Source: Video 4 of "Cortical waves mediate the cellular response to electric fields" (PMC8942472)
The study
The authors examine travelling patches of F-actin and signalling activity at the cortex of Dictyostelium discoideum, and whether electric fields affect them. They electrically fuse many cells into giant cells, up to ten times the diameter of a single cell, so that cortical activity can be followed separately from movement of the whole cell. They use flat and nanoridged surfaces.

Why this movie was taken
It belongs to the basic description of giant cells, with the focus on the dorsal membrane (the side away from the surface); other movies show the basal membrane. No electric field is mentioned for this movie. The single grey channel is limE-RFP, which reports F-actin (brighter means more F-actin). It is a time-lapse confocal movie, one frame every 10 s, with a printed clock running from 00:00:00 to 00:04:50. Scale bar 10 µm. The surface type, exact strain and height of the focal plane are not stated for this movie.

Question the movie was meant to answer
What does F-actin look like at the dorsal membrane of a giant cell, where is it found, and how does it change over time?

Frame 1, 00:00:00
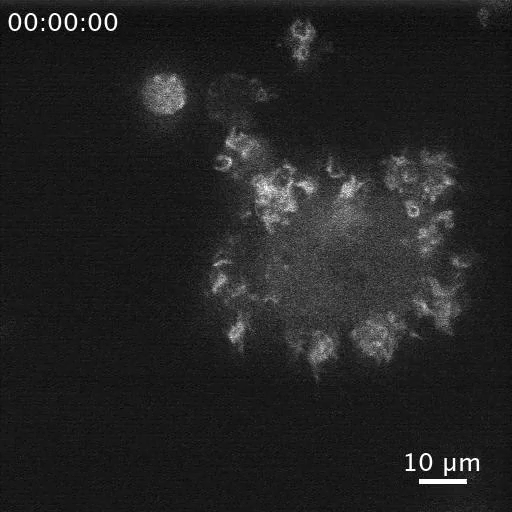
This giant cell is many Dictyostelium cells electrically fused into one, sharing a cytoplasm beneath a continuous cortex. It spans roughly 50 µm, while the rounded cell nearby is about 10 µm across. In Dictyostelium generally, Ras and PI3K activity switches on locally in an excitable manner and drives Arp2/3-dependent actin branching. The resulting patches push out pseudopods, ruffles or macropinocytic cups, then disassemble. LimE-RFP binds this F-actin, but the upstream signals are not imaged here. A cell this large has room for many such patches at once, so the movie can ask where the dorsal cortex polymerises actin and how long each site lasts.

At the start, the cell is already active at many separate sites and has no single front. F-actin is concentrated in ruffled clusters around the periphery, with quieter stretches between them, while the broad centre carries only a diffuse signal, probably unbound reporter in the cytoplasm. Some clusters taper into points, as thin protrusions would. A ring about 2.5 µm wide on the right margin, and an open one nearly 4 µm wide on an oval body at the upper left, are probably cups cut in cross-section, although actin-coated vesicles would look similar. That oval body adjoins the giant cell and may be unfused, so some of the actin there may not be the giant cell's own. Because one optical plane may cut through a domed cell, the empty centre could be cell interior rather than quiet dorsal membrane. One frame cannot show whether the patches travel.

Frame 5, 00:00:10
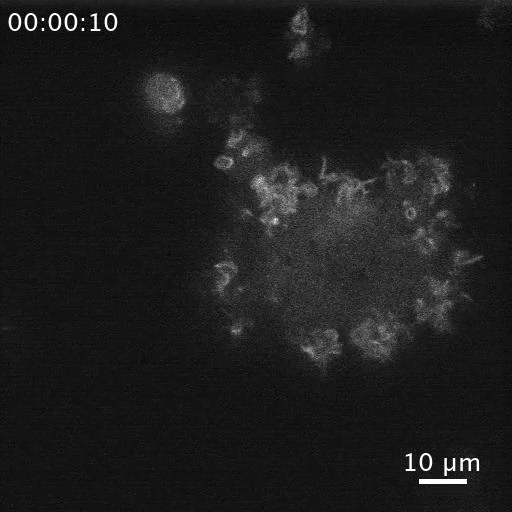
The giant cell rebuilds the actin within its active sites faster than it moves the sites themselves. After 10 s, most peripheral clusters are still in place but their internal folds are rearranged, as expected if filaments turn over within seconds while the activity that sustains each site lasts longer. On the upper edge, a compact F-actin mass has opened into a branching network with thin spikes, and another spike now projects from the right edge. These are probably filopodia or ruffles seen edge-on, either newly extended or swung into the optical plane.

The lower-left cluster has shrunk, suggesting local disassembly or withdrawal from the plane, while a patch above it has become a more open, curved band. The two clearest small rings persist with only slight changes in shape and position, so neither cup nor vesicle is ruled out. LimE-RFP is dimmer everywhere, including in the neighbouring round cell, so the overall drop is probably optical rather than actin loss.

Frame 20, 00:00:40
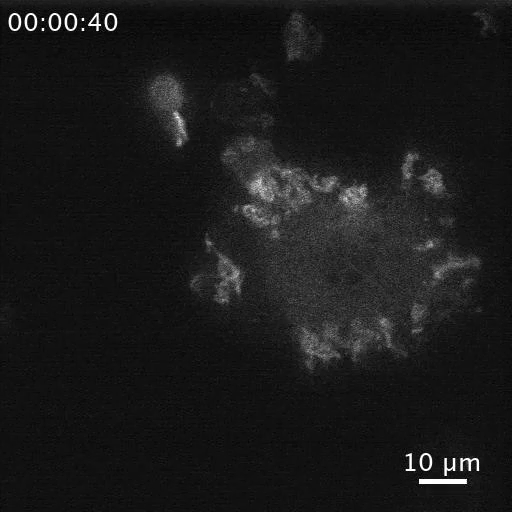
The giant cell keeps F-actin at its margin, but individual sites now follow different courses, as expected if local excitable activity starts and ends independently under a shared cytoplasm. On the right, the thin spike and neighbouring network give way within 10 s to a broad curved band that persists, more like a ruffle seen edge-on than a lone filopodium. The left cluster enlarges and spreads outward, the upper-right network resolves into two compact patches, and the lower-left cluster disappears. The two lower clusters merge into a nearly continuous belt, perhaps by lateral spread of actin assembly.

The right-hand ring is gone after 10 s, while the left one, on the adjoining oval body, fades over 20–30 s. In ordinary Dictyostelium cells, released macropinosomes rapidly lose their F-actin coat (PMC7614961), but cup collapse or loss from the plane would look the same.

The round neighbour builds an F-actin-rich protrusion that reaches about 7 µm in 30 s, so unassembled actin can be mobilised quickly at one site. The giant cell's centre remains patch-free.

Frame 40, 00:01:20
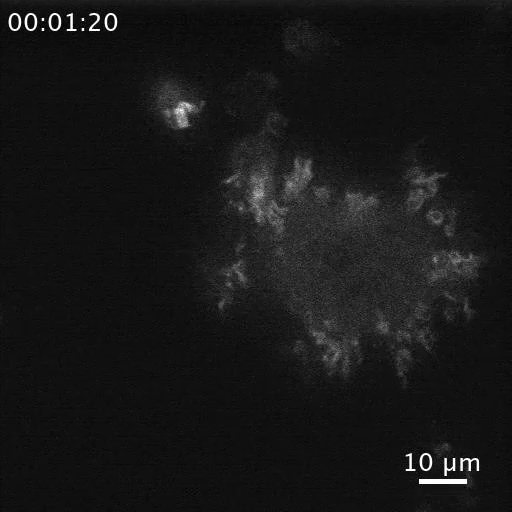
The giant cell keeps most active regions going for tens of seconds while actin within them splits, spreads and clears. Along the upper-left edge, a nearly continuous F-actin mass breaks up by 60 s, and one piece lengthens outward into a finger-like ruffle. The right-hand band crumples into small loops. The lower belt thins and splits again, but the new gap lies about 5 µm farther along the margin than the old one, so its actin has been shared out afresh rather than the two original clusters simply parting. Local exhaustion of excitable signalling, followed by faster disassembly than branching, would produce such gaps, though the signals are unseen.

The left cluster thins to a few strands. Because cytoplasmic reporter also dims, its loss of shape is better evidence for disassembly or withdrawal than brightness alone.

Near the upper right, a ring about 3 µm wide emerges from an irregular patch within 10 s, suggesting a cup or newly closed macropinosome.

The round neighbour shortens its protrusion by 60 s, then spreads its F-actin into a broad, spiky ruffle, so it reshapes this front rather than abandoning it.

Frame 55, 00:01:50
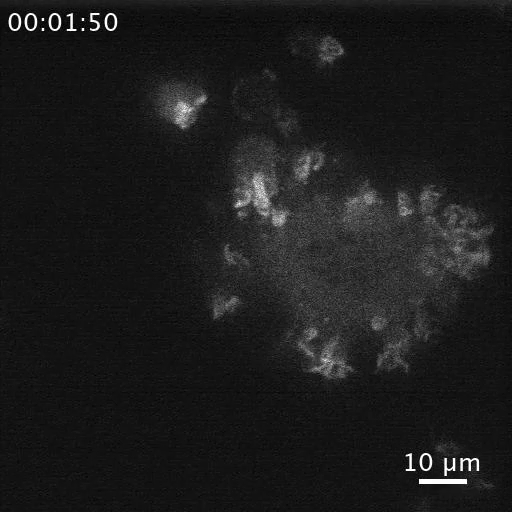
The giant cell now expands its activity on the right while neighbouring sites shrink or are remodelled. Over 30 s the right-hand cluster spreads along the margin and about 2–3 µm outward into a looped network, while the small patches below it fade. Actin assembly probably spreads sideways into recovered cortex, although separate new patches could merge the same way.

The 3 µm ring shrinks within 10 s and loses its clear centre by 20 s, fitting coat loss, cup collapse or departure from the plane. The finger-like ruffle opens into a loop, then two curved folds. The left site divides into two patches about 7 µm apart within 10 s. The upper patch keeps fading throughout, while the lower one gains F-actin by 30 s, so the site is losing one half and strengthening the other rather than ending as a whole.

A small cell above the giant cell builds a 5 µm patch within about 20 s, showing how quickly a new site ignites. The upper-left mass caps the oval, 8–9 µm cytoplasmic body, so part of it probably belongs to that adjoining cell rather than to the giant cell.

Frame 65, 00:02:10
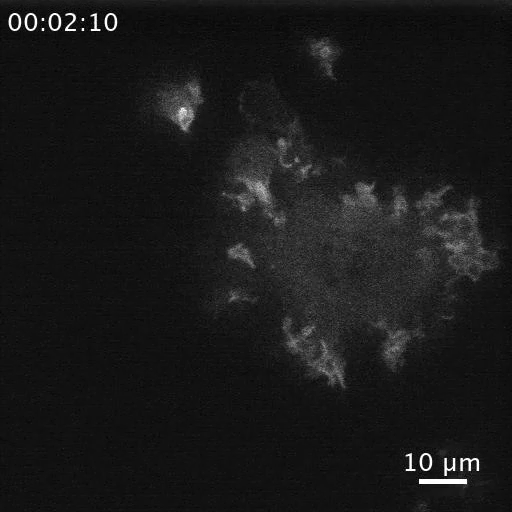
The giant cell redistributes actin assembly along its margin, and sites about 10 µm apart follow opposite courses. Of the two left patches, the upper thickens into a compact wedge while the lower shrinks to a remnant over 20 s. Local control of assembly fits this better than a cell-wide rise or fall in available actin, though changes in height could contribute.

The lower-left cluster lengthens along the margin by roughly 3 µm toward the left patches, probably by assembly at its ends. The right-hand network holds its new territory and opens into larger loops, suggesting that the expanded site is sustained as its folds remodel. The two curved folds at the upper edge break into small pieces within 10 s, then leave a thin hooked strand.

A 2–3 µm spot inside the lower margin fades over 20 s, consistent with coat loss or departure from the plane. The round neighbour forms a small ring at its tip, probably a cup, so these structures are not unique to giant cells.

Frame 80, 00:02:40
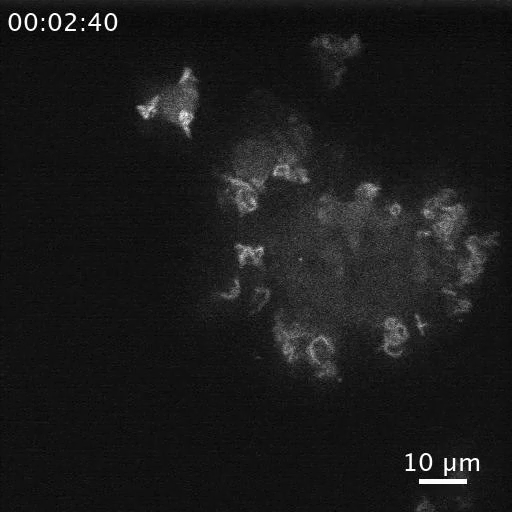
The giant cell reorganises several ruffled sites into rings, probably macropinocytic cups cut in cross-section. In the lower-left cluster, a small loop widens through an arch into an oval about 5 µm across within 20–30 s, while the lower-right cluster resolves into stacked loops. In Dictyostelium generally, a Ras/PIP3 patch recruits the actin-assembly factor SCAR/WAVE to its border, raising a rim around the patch (PMC5154761); expansion of such a patch could widen this ring. Ruffles folding together could look similar, and no closure is visible.

A smaller, 2–3 µm ring emerges from the elongated upper-edge patch and keeps its size for about 20 s, so it could be a cup or a coated vesicle.

The centre is no longer evenly diffuse: faint streaks and mottling now reach inward from beneath the upper edge, perhaps weak dorsal F-actin or a small change of plane.

The lower left remnant rekindles as two curved folds, while the right-hand network separates into two clusters, so its expanded territory is not sustained as one site. The round neighbour retains its tip ring while building two other protrusions, showing that even a small cell supports several concurrent fronts.

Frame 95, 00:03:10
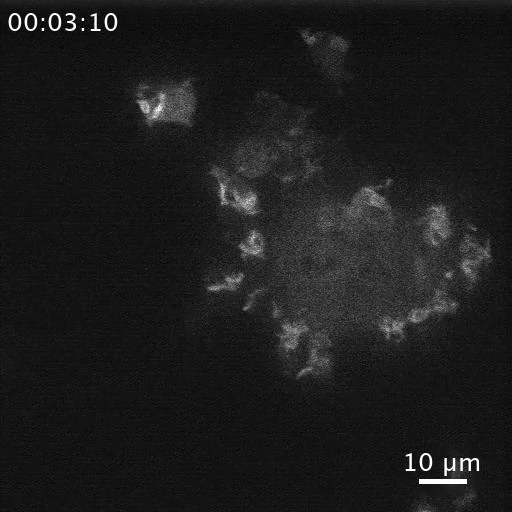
The giant cell now dismantles several of its rings, and they end in different ways. The 5 µm oval on the lower margin opens on one side within 10 s, becomes an arch, then leaves an irregular patch and a bright outer strand. This fits a cup or ruffle collapsing without sealing better than a closed macropinosome, although tilting through the plane could look similar. The isolated small ring near the upper right instead shrinks to a dot by 20 s and is gone by 30 s, as expected for coat loss or departure from the plane. It shifts about 1.5 µm toward the cell centre as it shrinks, but the local margin draws back with it, so the shift does not prove uptake.

The stacked loops at the lower right condense into a patch that joins its neighbours in a chain about 16 µm long, probably as separate sites extend along the margin. On the upper edge, a compact cap broadens over a cytoplasm-filled bulge, resembling a pseudopod front. The left site sends out a tapered protrusion. The central streaks fade by 20 s.

The round neighbour loses two of its three fronts and concentrates F-actin in one. Competition between fronts is possible, but ordinary cells average two to three PIP3 domains with wide variation (PMC7614961), so chance loss would also explain it.

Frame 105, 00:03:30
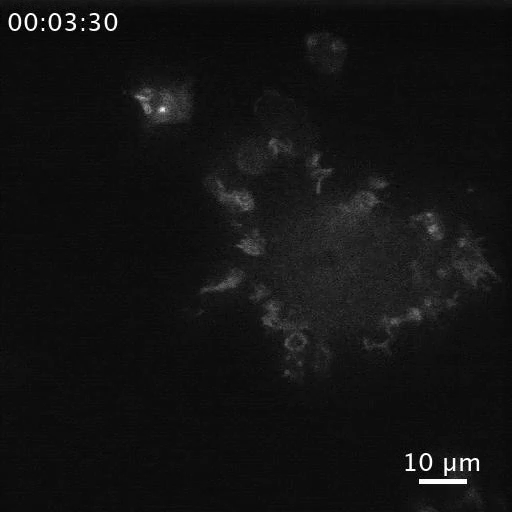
The giant cell restarts cup-like activity on its lower margin soon after the earlier oval collapsed, as expected if that stretch of cortex stays excitable. The outer strand gives way to a new oval by 10 s, which fades to a faint arc by 20 s. Meanwhile the patch about 7 µm away becomes a clear ring roughly 4 µm wide. Both are probably short-lived cups, though a coated macropinosome would look similar and no closure is seen.

The lower-right chain breaks into separate spots and a branched strand appears about 3 µm beyond it, while the right-hand cluster pushes spikes outward. On the left, the tapered protrusion lengthens to about 10 µm. The upper-edge cap shrinks to a small looped patch without advancing, so it was not a sustained pseudopod front. A branched strand develops farther left. The overall signal has dimmed, so these changes in shape are the safer evidence.

The round neighbour forms a compact internal spot behind its front, perhaps a condensing fold or vesicle coat. The body at the upper left now has a smooth, closed outline, strengthening the case that it is unfused.

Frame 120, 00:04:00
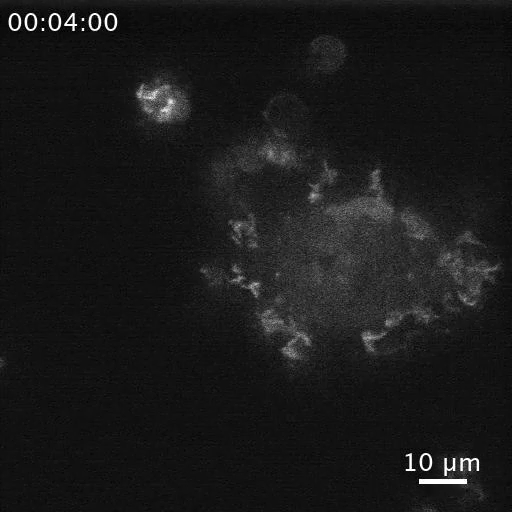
The giant cell broadens one upper-right margin site into a sheet. Its looped patch extends within 20 s into a smooth, hazy band about 14 µm long, topped by a separate spike by 30 s. The site has probably rekindled, with an actin-rich lamella or dorsal ruffle now seen more face-on, so the earlier shrinkage was a pause rather than an end.

The 4 µm lower-margin ring flattens by 10 s and opens into a bent strand by 20 s, favouring a collapsing cup over a sealed macropinosome. The lower-right spots rejoin with the branched strand within 10 s into a continuous belt, and the right-hand network enlarges. On the left, the tapered protrusion shortens within 10 s and later fragments, while the upper-left cluster fades.

Faint central mottling returns around small rounded dark areas, probably vacuoles or nuclei that exclude the reporter. Diffuse signal also rises, so a slight focal change could explain it. The round neighbour's spot becomes part of winding ridges, favouring folds over a vesicle coat.

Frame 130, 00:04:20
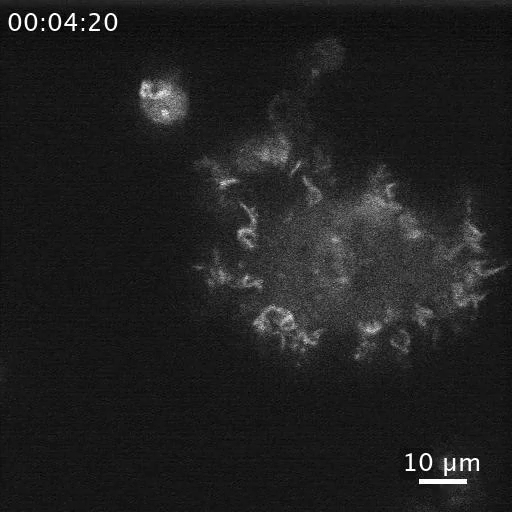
The giant cell opens several marginal sites into cup-like loops while its upper-right sheet loses definition. In the lower-left cluster, a dense patch becomes a ring about 7 µm wide by 10 s, then a subdivided arch nearly 9 µm across. Outward spread of actin assembly around an actin-poor centre probably widens this cup, but folding ruffles could also do so. The left site resolves into two curved strands, then a hook ending in a small loop. The lower-right belt breaks up again as a 4 µm ring forms beyond it.

The sheet's left part fades over 20 s and its spike shrinks to a short hook, suggesting disassembly or tilting, while hazy F-actin remains beneath the hook. The right-hand network thins into separate spiky clusters.

Near the centre, the mottling sharpens into a broken band about 10 µm long with two spots more than twice as bright as the surrounding cytoplasm. This strengthens the case for dorsal F-actin away from the margin, either newly assembled or brought into the plane.

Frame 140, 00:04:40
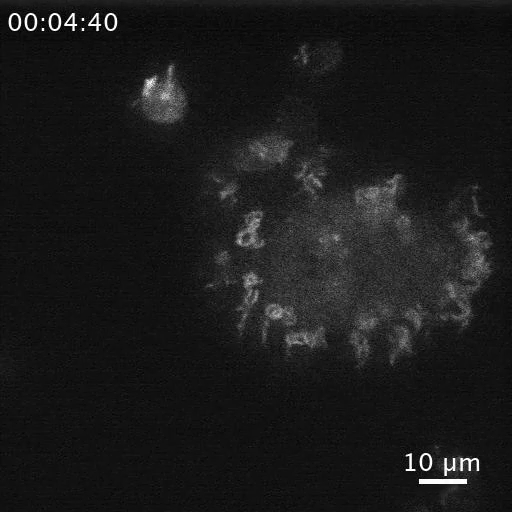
The giant cell contracts its largest cup-like site while neighbouring sites build new loops. In the lower-left cluster, the nearly 9 µm arch becomes a ring about 5 µm wide by 10 s, then about 4 µm with a small dark centre. In ordinary Dictyostelium, cups can close by inward movement of the lip, but an abortive cup may also constrict without closing (PMC7614961); no sealing is seen here. The left hook rounds up by 10 s into two stacked loops that persist. Below them, a 3 µm ring forms, then gives way to a looped strand over 10 µm long. At the lower right, the 4 µm ring lasts 10 s before becoming an irregular, outward-stretched patch.

The right-hand clusters rejoin into a nearly continuous arc about 20 µm long, again suggesting lateral spread. At the upper edge a sharp-edged band about 10 µm wide re-forms, so this site keeps remaking its sheet rather than ending.

The central band shrinks to one small patch, so this dorsal activity remains limited in extent. The round neighbour extends a thin, filopodium-like spike.

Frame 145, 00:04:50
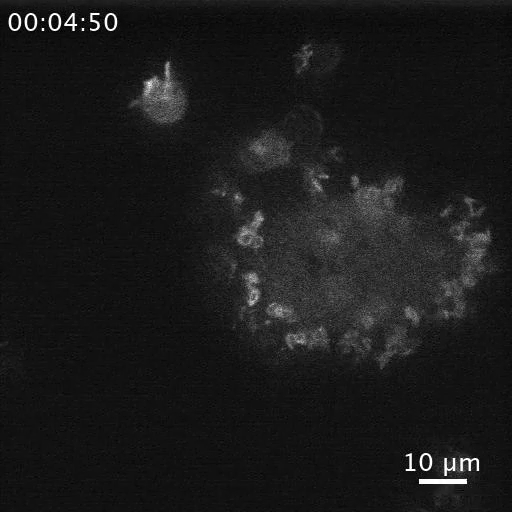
The giant cell ends the movie as it began, with many marginal sites being rebuilt at once and no single front. The lower-left ring loses its clear dark centre within 10 s and becomes a compact patch, which fits either a cup closing or its walls collapsing; no sealed vesicle is seen moving inward. The looped strand beside it loses its tail and leaves two small loops, so its outer filaments probably disassembled or left the plane. The upper-right sheet loses its sharp edge, keeping F-actin mainly in a spot and a patch at its two corners, while the right-hand arc breaks up again, its lower part opening into a loop.

The central patch blurs but persists, having lasted about 30 s. Across nearly five minutes, no patch visibly travels across the centre, though a single plane could miss dorsal activity. Along the margin, by contrast, activity does shift: since about 00:01:50 the lower-left active region has moved roughly 10 µm toward the left sites, lighting up at one end and fading at the other. This fits slow lateral spread of assembly, although successive new sites or reshaping of the cell would look similar. Actin structures often change within 10 s, while many marginal regions stay active or rekindle for much longer, as expected of excitable cortex.

The round neighbour keeps its thin spike and lengthens a second one from its side.

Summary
A giant Dictyostelium cell shares one cytoplasm, yet its cortex assembles actin at many separate marginal sites. In Dictyostelium generally, local excitable Ras/PI3K activity drives branched actin assembly there; this movie shows only the F-actin. At 00:00:00, ruffled clusters already ring a diffuse, patch-free centre. Individual folds often change within 10 s, whereas active regions last tens of seconds or rekindle. Neighbouring clusters merge and split repeatedly; on the lower margin a belt formed by 00:00:40 splits by 00:01:20 about 5 µm from the original gap. Sites about 10 µm apart follow opposite courses around 00:02:10, favouring local control. From 00:01:50 to 00:04:50 the lower-left active region shifts about 10 µm along the margin. Several sites form rings, probably macropinocytic cups: a 5 µm oval at 00:02:40 opens and collapses by 00:03:10, and a nearly 9 µm arch at 00:04:20 shrinks to a compact patch by 00:04:50. A smooth actin sheet forms at the upper edge around 00:04:00, re-forms at 00:04:40 and loses its edge 10 s later. The cell ends with many active sites and no single front.

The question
The movie answers this partly. In the imaged plane, F-actin forms ruffles, spikes, loops and rings about 2–9 µm wide, with occasional sheets. It lies mainly around the margin (00:00:00, 00:02:40, 00:04:50), and sites appear, split, merge, fade and rekindle over 10 s to tens of seconds (00:01:20 to 00:04:50). The centre stays mostly diffuse, apart from faint streaks at 00:02:40 and a band at 00:04:20 that shrinks to a small patch by 00:04:40 and persists to the end. No patch visibly crosses the centre, although activity shifts along the margin. Some upper-left actin belongs to an adjoining, probably unfused cell. Another giant cell imaged dorsally in this study shows the same marginal ruffles around a mostly diffuse centre with occasional spots. Its basal plane carries broad, bright-edged bands at times, which never appear here, so a plane above the basal surface is likely. Basal views also have band-free spells, and one plane through a domed cell might sample dorsal cortex only near its edge, so a quiet dorsal centre is not established.

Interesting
First, many rings seem to end without sealing. The ovals that opened at 00:03:10 and 00:04:20 suggest that cups often abort. In ordinary cells cups are known to fail, usually as their PIP3 domain fades, sometimes after constricting without closing (PMC7614961); whether they fail more often in giant cells is open. I am moderately unsure, since tilting looks similar. Fast volumetric imaging with fluorescent dextran and a PIP3 marker would separate collapse from uptake.

Second, marginal regions rekindle soon after fading: the upper left patch is faintest at 00:01:50 and thick again by 00:02:10, and the lower margin restarts by 00:03:30. These regions may keep residual signalling or a favourable membrane shape; migrating cells tend to start new pseudopods near previous ones (PMC7465517). The recurrence is clear, but local memory is a guess. Kymographs around the margin, compared with randomised site positions and combined with Ras imaging, would test it.

Third, the small round neighbour goes from three fronts at 00:02:40 to one at 00:03:10, while the giant cell keeps many. Competition through a limited component or membrane tension may weaken with distance. Confidence is low with one neighbour, and ordinary cells average two to three PIP3 domains with wide variation (PMC7614961), so chance could explain it. Counting fronts across cell sizes and altering tension locally would test this.

